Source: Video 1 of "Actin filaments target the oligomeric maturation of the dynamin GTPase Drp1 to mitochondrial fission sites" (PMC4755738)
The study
The authors use live-cell microscopy of cultured human osteosarcoma (U2OS) cells, along with work on purified proteins, to study how Drp1, a cytosolic protein needed for mitochondrial division, comes to be on mitochondria and how this relates to fission.

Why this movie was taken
It is part of the basic description of Drp1 in unstimulated cells. The cells (gDrp1-U2OS) stably express GFP-Drp1, with endogenous Drp1 partly suppressed by shRNA, and transiently express mito-BFP, a mitochondrial matrix marker. Left panel: GFP-Drp1 in green, mitochondria shown in red. Right panel: the same region, mitochondria in red, with only the Drp1 signal that image analysis scored as mitochondrially associated, pseudo-coloured blue. Diffuse cytosolic GFP was removed by background subtraction, leaving spots called puncta, which probably represent Drp1 oligomers. Single confocal plane, one frame every 3 s; the printed clock (min:sec) runs from 00:00 to 01:30. Scale bar 2 µm.

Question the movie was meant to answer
Where are Drp1 puncta relative to mitochondria, and what do the puncta and the mitochondria do over time?

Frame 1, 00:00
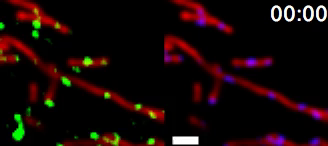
Drp1 is already assembled on mitochondria in this unstimulated cell, yet most of its puncta sit on tubules that remain continuous. Drp1 is a cytosolic GTPase that, from other work, exchanges with the outer mitochondrial membrane, where receptors such as Mff help recruit it. There it oligomerises into rings or spirals, and GTP hydrolysis drives the constriction that helps divide the organelle. The movie asks where these oligomers sit, whether they move or grow, and how often one leads to division.

Mito-BFP fills the matrix of a long, branched tubule and several short mitochondria. GFP-Drp1 puncta are spaced along the long tubule, with one beside its branch point and another capping the free tip of the side branch. A short mitochondrion carries a bright punctum near its middle, while another beside the side branch has none. The matrix is not clearly narrowed at most puncta, so Drp1 presence alone does not mark a division under way. The tip punctum could be left from an earlier fission, but one frame cannot show that.

Other puncta, including a large elongated cluster, lie off any visible mitochondrion and are excluded by the association analysis. They may be cytosolic oligomers, Drp1 on other organelles such as peroxisomes, or Drp1 on mitochondria outside this plane.

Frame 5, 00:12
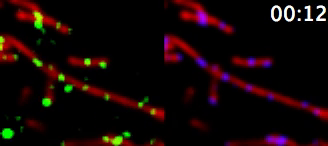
Drp1 is turning over and shifting on a mitochondrial network that stays intact: no tubule divides in these 12 s, although several puncta persist. The punctum next to the branch point lies against the long tubule at first, then separates from it by 00:09, about 0.5 µm from where it began, and drops out of the mitochondrial score. A smaller punctum remains at the tubule edge and is brighter by 00:12. This could be an oligomer splitting or detaching while another assembles, or two independent puncta; 3 s sampling cannot decide.

The mid-body punctum on the short mitochondrion and the one at the side-branch tip stay put, but the tip signal falls to under a third at 00:06 and recovers. The matrix at the tip does not dim with it, so loss and return of Drp1 subunits fits better than the tip leaving the focal plane. The small mitochondrion beside the branch dims without dividing, probably by tilting out of focus. The large off-mitochondrial cluster rearranges within 3 s, so at least part of that Drp1 is mobile.

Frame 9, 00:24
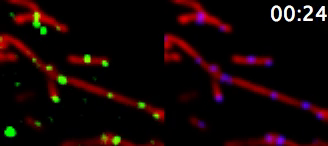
A mitochondrial Drp1 punctum beside the branch point appears to grow by merging with a neighbour. The off-mitochondrial punctum there, which seems to be the one that earlier lay against this tubule, closes on the smaller one at the tubule edge by 00:15. The two form one elongated body at 00:18 and 00:21, which is compact and larger than the original tubule punctum by 00:24. Its total Drp1 signal is near the sum of the two, as expected if preformed assemblies coalesce. What carries the incoming punctum is not visible; diffusion, or movement along ER or actin, are possibilities. Overlap below the resolution limit could also mimic fusion. At the uppermost junction a similar encounter does not last: an off-mitochondrial punctum touches the resident Drp1 at 00:15 and 00:18, is apart at 00:21 and touches again at 00:24.

Upstream of the branch point, another punctum extends toward it at 00:21, then by 00:24 leaves a faint remnant and a separate spot nearer the junction, consistent with redistribution or splitting. The side-branch tip loses its punctum at 00:18 and has one again at 00:21; the tip matrix also dims at 00:18, so focus probably contributes.

The tubule remains continuous, so even this enlarged punctum has not yet led to division.

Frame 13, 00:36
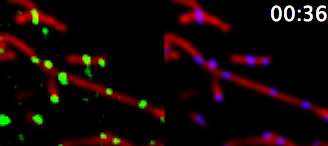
Drp1 assemblies at fixed sites grow and shrink within seconds, and no mitochondrion divides. Upstream of the branch point, the faint remnant seen at 00:24 becomes a bright punctum by 00:27 and persists, so a site that looked depleted was refilled. Its neighbour nearer the junction vanishes at 00:30, returns at 00:33 and is larger by 00:36. Likewise, the small dim mitochondrion below the side branch almost loses its Drp1 at 00:30, then carries a bright punctum by 00:36. Its matrix does not brighten in parallel, which favours real Drp1 arrival or assembly over refocusing, though it doesn't exclude focus.

The merged junction punctum stays together but elongates, with one end projecting off the tubule, so it may be two abutting oligomers rather than one fully fused body. Downstream on the same tubule, puncta fade or disappear at 00:27 and then recover, while the matrix along most of that tubule keeps its brightness. Drp1 exchange is therefore likelier than the whole stretch slipping out of focus. The side-branch tip now stays occupied throughout. The matrix remains continuous beneath these puncta, so neither persistence nor growth has yet produced fission.

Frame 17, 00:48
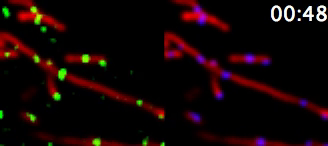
Drp1 oligomers are both dispersing and consolidating on mitochondria, with no fission. On the long tubule, a punctum downstream of the branch point becomes two spots at 00:39, several small ones by 00:42, and almost nothing by 00:45. The tubule stays continuous, so this assembly ended without division. Disassembly or sliding of fragments along the membrane could explain it. The steady fading of the punctum just upstream of the junction also fits subunit loss. By contrast, two puncta on the lowest tubule give way to one large punctum by 00:39 that persists. This could be another merger, but the smaller of the two had already vanished and returned around 00:27, so its loss beside a growing neighbour would look the same.

The enlarged branch-point punctum persists, compacting at 00:42 and elongating again. The matrix beneath it begins to thin: at its weakest it falls from about three-quarters of the brightness of the adjoining tubule at 00:39 to about half at 00:42 and 00:45, with a partial recovery at 00:48. The mitochondrion is probably constricting under this Drp1, though it remains joined.

At the uppermost junction, an elongated punctum resolves into two, one on each arm. The matrix connecting the arms stays bright, so the oligomer has split or spread without the mitochondrion dividing.

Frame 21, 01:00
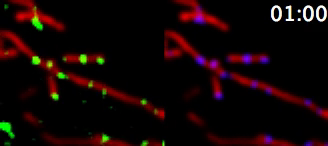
The branch-point mitochondrion is now the best candidate for division in this field. Its merged Drp1 punctum stays large and compact through 00:51, then by 00:54 is smaller and stretched along the tubule, and by 01:00 smaller still. Over the same frames the matrix at this site falls from about half the brightness of the adjoining tubule to about a quarter, so the mitochondrion thins while its Drp1 shrinks. Constriction by a maturing oligomer that then loses subunits would fit. The two sides remain closely aligned, and a residual matrix signal of this size could be a thin neck or blur between two ends. Matrix separation also would not prove that the outer membrane has divided.

Another apparent merger occurs at the uppermost junction, where an off-mitochondrial punctum approaches at 00:51 and joins the resident Drp1 by 00:54, forming an elongated body still present at 01:00. A punctum there touched and parted earlier, so contact need not mean fusion.

Elsewhere, Drp1 cycles without division. The side-branch tip nearly empties at 00:54 and refills by 01:00 with its matrix unchanged. The small mitochondrion below loses its punctum, regains it at 00:54, and is nearly bare by 01:00 although its matrix remains visible. Small puncta repopulate the depleted downstream tubule. The short mitochondrion keeps its mid-body punctum and stays intact.

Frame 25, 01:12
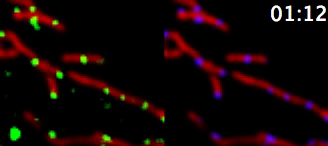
The long mitochondrion divides beside its branch point, at the site where merged Drp1 persisted as the matrix thinned. At 01:06 the Drp1 there resolves into two puncta, one on each facing matrix end. By 01:09 the matrix signal between the ends drops to about a tenth of that in the tubule, and the gap widens from roughly 0.55 µm at 01:06 to 0.8 µm at 01:12. The branch-side end keeps a compact punctum while the downstream end is bare in these two frames. The oligomer probably split as the membrane was cut; the downstream part may then have disassembled, or dropped below detection. Matrix label cannot time outer-membrane scission, but the widening gap makes simple constriction unlikely.

Upstream, the smaller punctum moves along the tubule to its larger neighbour by 01:03 and is indistinguishable from it by 01:09, suggesting another merger on a continuous mitochondrion. At the uppermost junction, the punctum that had seemed to merge is separate again at 01:06, so those two oligomers had touched rather than fused irreversibly. The downstream tubule loses most of its Drp1 at 01:06 and regains it by 01:09, with the matrix unchanged. The side-branch tip punctum briefly gives rise to a second spot, then is single again. The short mitochondrion's mid-body punctum persists without division: a long-lived oligomer is not sufficient for fission.

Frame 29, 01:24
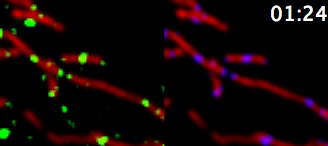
Both new mitochondrial ends now carry Drp1, and the division holds: the matrix ends beside the branch point stay roughly 0.8–0.9 µm apart without rejoining. The downstream end gains faint Drp1 at 01:15 and a bright punctum by 01:18, facing the one on the branch side, so Drp1 was either recruited anew to this end or had been below detection. At 01:18 the two puncta almost touch across the gap, although the matrix ends have not come closer. Drp1 may therefore sit on narrow membrane beyond the matrix, and a thin outer-membrane link, invisible to a matrix marker, is still possible. Both puncta dim at 01:21 and persist at 01:24.

Elsewhere Drp1 turns over without fission. Upstream, a small punctum is back at 01:15 near the site from which one seemed to merge with its larger neighbour, so that site has refilled. Two puncta on the downstream tubule are lost by about 01:18, leaving continuous matrix. The large punctum on the lowest tubule nearly vanishes at 01:18 and rebuilds by 01:24. The side-branch tip punctum becomes two at 01:21, then shrinks. The short mitochondrion's mid-body punctum enlarges and Drp1 marks both tips, yet it remains whole, so a larger oligomer still does not ensure division.

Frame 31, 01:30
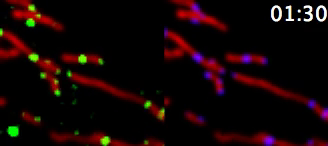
The division beside the branch point holds to the end of the movie: the two matrix ends stay about 0.9 µm apart, each still carrying Drp1. The branch-side punctum is dimmer from 01:27, consistent with subunit loss after scission. A thin outer-membrane link is less likely now but not excluded.

The side branch shifts against its parent. By 01:27 its base has swung away from the new end, and at 01:30 a Drp1 punctum sits at that base. The matrix linking branch and parent is no fainter than it has been throughout, about half as bright as the branch itself, so separation is not shown. Bending, tilt or two mitochondria lying in contact could explain the shift. Two puncta persist along the branch.

The small mitochondrion below, bare at 01:24, gains Drp1 at one tip, then a second spot toward its other end, probably by new recruitment. The large off-mitochondrial cluster is almost gone at 01:27 and back at 01:30; it was already at the edge of the field at 01:24, so it probably moved out of view and returned rather than disassembled.

The short mitochondrion remains whole around its mid-body punctum. Over 90 s, many Drp1 assemblies yielded one convincing fission.

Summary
Drp1 cycles between cytosol and the mitochondrial outer membrane, where, from other work, it oligomerises and constricts the organelle by GTP hydrolysis. In this unstimulated cell, Drp1 puncta sit on most mitochondria from 00:00, along tubules, near junctions and at tips, and nearly all turn over without division. They fade, refill, split and apparently merge within seconds. Tubule Drp1 downstream of the branch point disperses by 00:45, returns by 00:57, nearly vanishes at 01:06 and is back by 01:09, while the matrix stays continuous.

One site differs. Beside the branch point, a punctum that had left the tubule by 00:09 joins a resident one between 00:15 and 00:24. The matrix there thins from about three-quarters of the adjoining brightness at 00:39 to half by 00:45–00:54 and a quarter by 01:00, as the Drp1 shrinks from 00:54. Drp1 resolves into two puncta at 01:06, and the matrix separates by 01:09, with a gap of roughly 0.8 µm at 01:12. Both new ends carry Drp1 by 01:18 and remain apart at 01:30, probably reflecting complete scission, although the matrix marker cannot exclude an outer-membrane link.

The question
The movie answers location and dynamics well, and the link to fission partly. Many Drp1 puncta are on mitochondria, but some, including a large cluster, lie off any mitochondrion in this plane (00:00, 00:24). Mitochondrial puncta persist, disappear, move along tubules, split and appear to merge (00:15–00:24, 01:03–01:09). Some contacts reverse: at the uppermost junction, puncta touch and part at 00:15–00:21, and a body joined at 00:54 is two again at 01:06. Most do not lead to division within 90 s: the short mitochondrion keeps its mid-body punctum throughout and stays whole. One convincing fission occurs at a punctum (01:06–01:12), leaving Drp1 on both ends (01:18, 01:30). The side branch shifts at 01:27–01:30 but its matrix link does not weaken. A single fission, one plane and 3 s sampling cannot give a fission rate or prove causation.

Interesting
First, a punctum not scored as mitochondrial at the time apparently merged with the one at the later fission site. It probably began beside the same tubule, so it may have been recaptured rather than delivered; transfer from ER or along actin is a guess. Confidence is moderate for the encounter and low for true fusion or causation, since other contacts reversed. Faster volumetric imaging with ER and actin markers, plus photoconvertible Drp1, would test it.

Second, Drp1 was seen on only the branch-side end at 01:09–01:12, then on both. The cut end may retain Drp1 below detection or recruit it anew, perhaps through curvature or local receptors. Confidence in the reappearance is fairly high, but focus could explain it. Photobleaching new ends, with an outer-membrane marker and Mff imaging, would separate these.

Third, the mid-body punctum lasted 90 s without fission. It may lack ER contact, actin or productive GTP hydrolysis, or simply need longer. The GFP tag may also prolong it: in other cells, tagged Drp1 hydrolyses GTP less and forms puncta that resist disassembly (PMC7479153). Persistence is clear; the reason is a guess. Longer imaging with ER and actin markers, and photobleaching to measure subunit turnover, would compare it with productive sites.

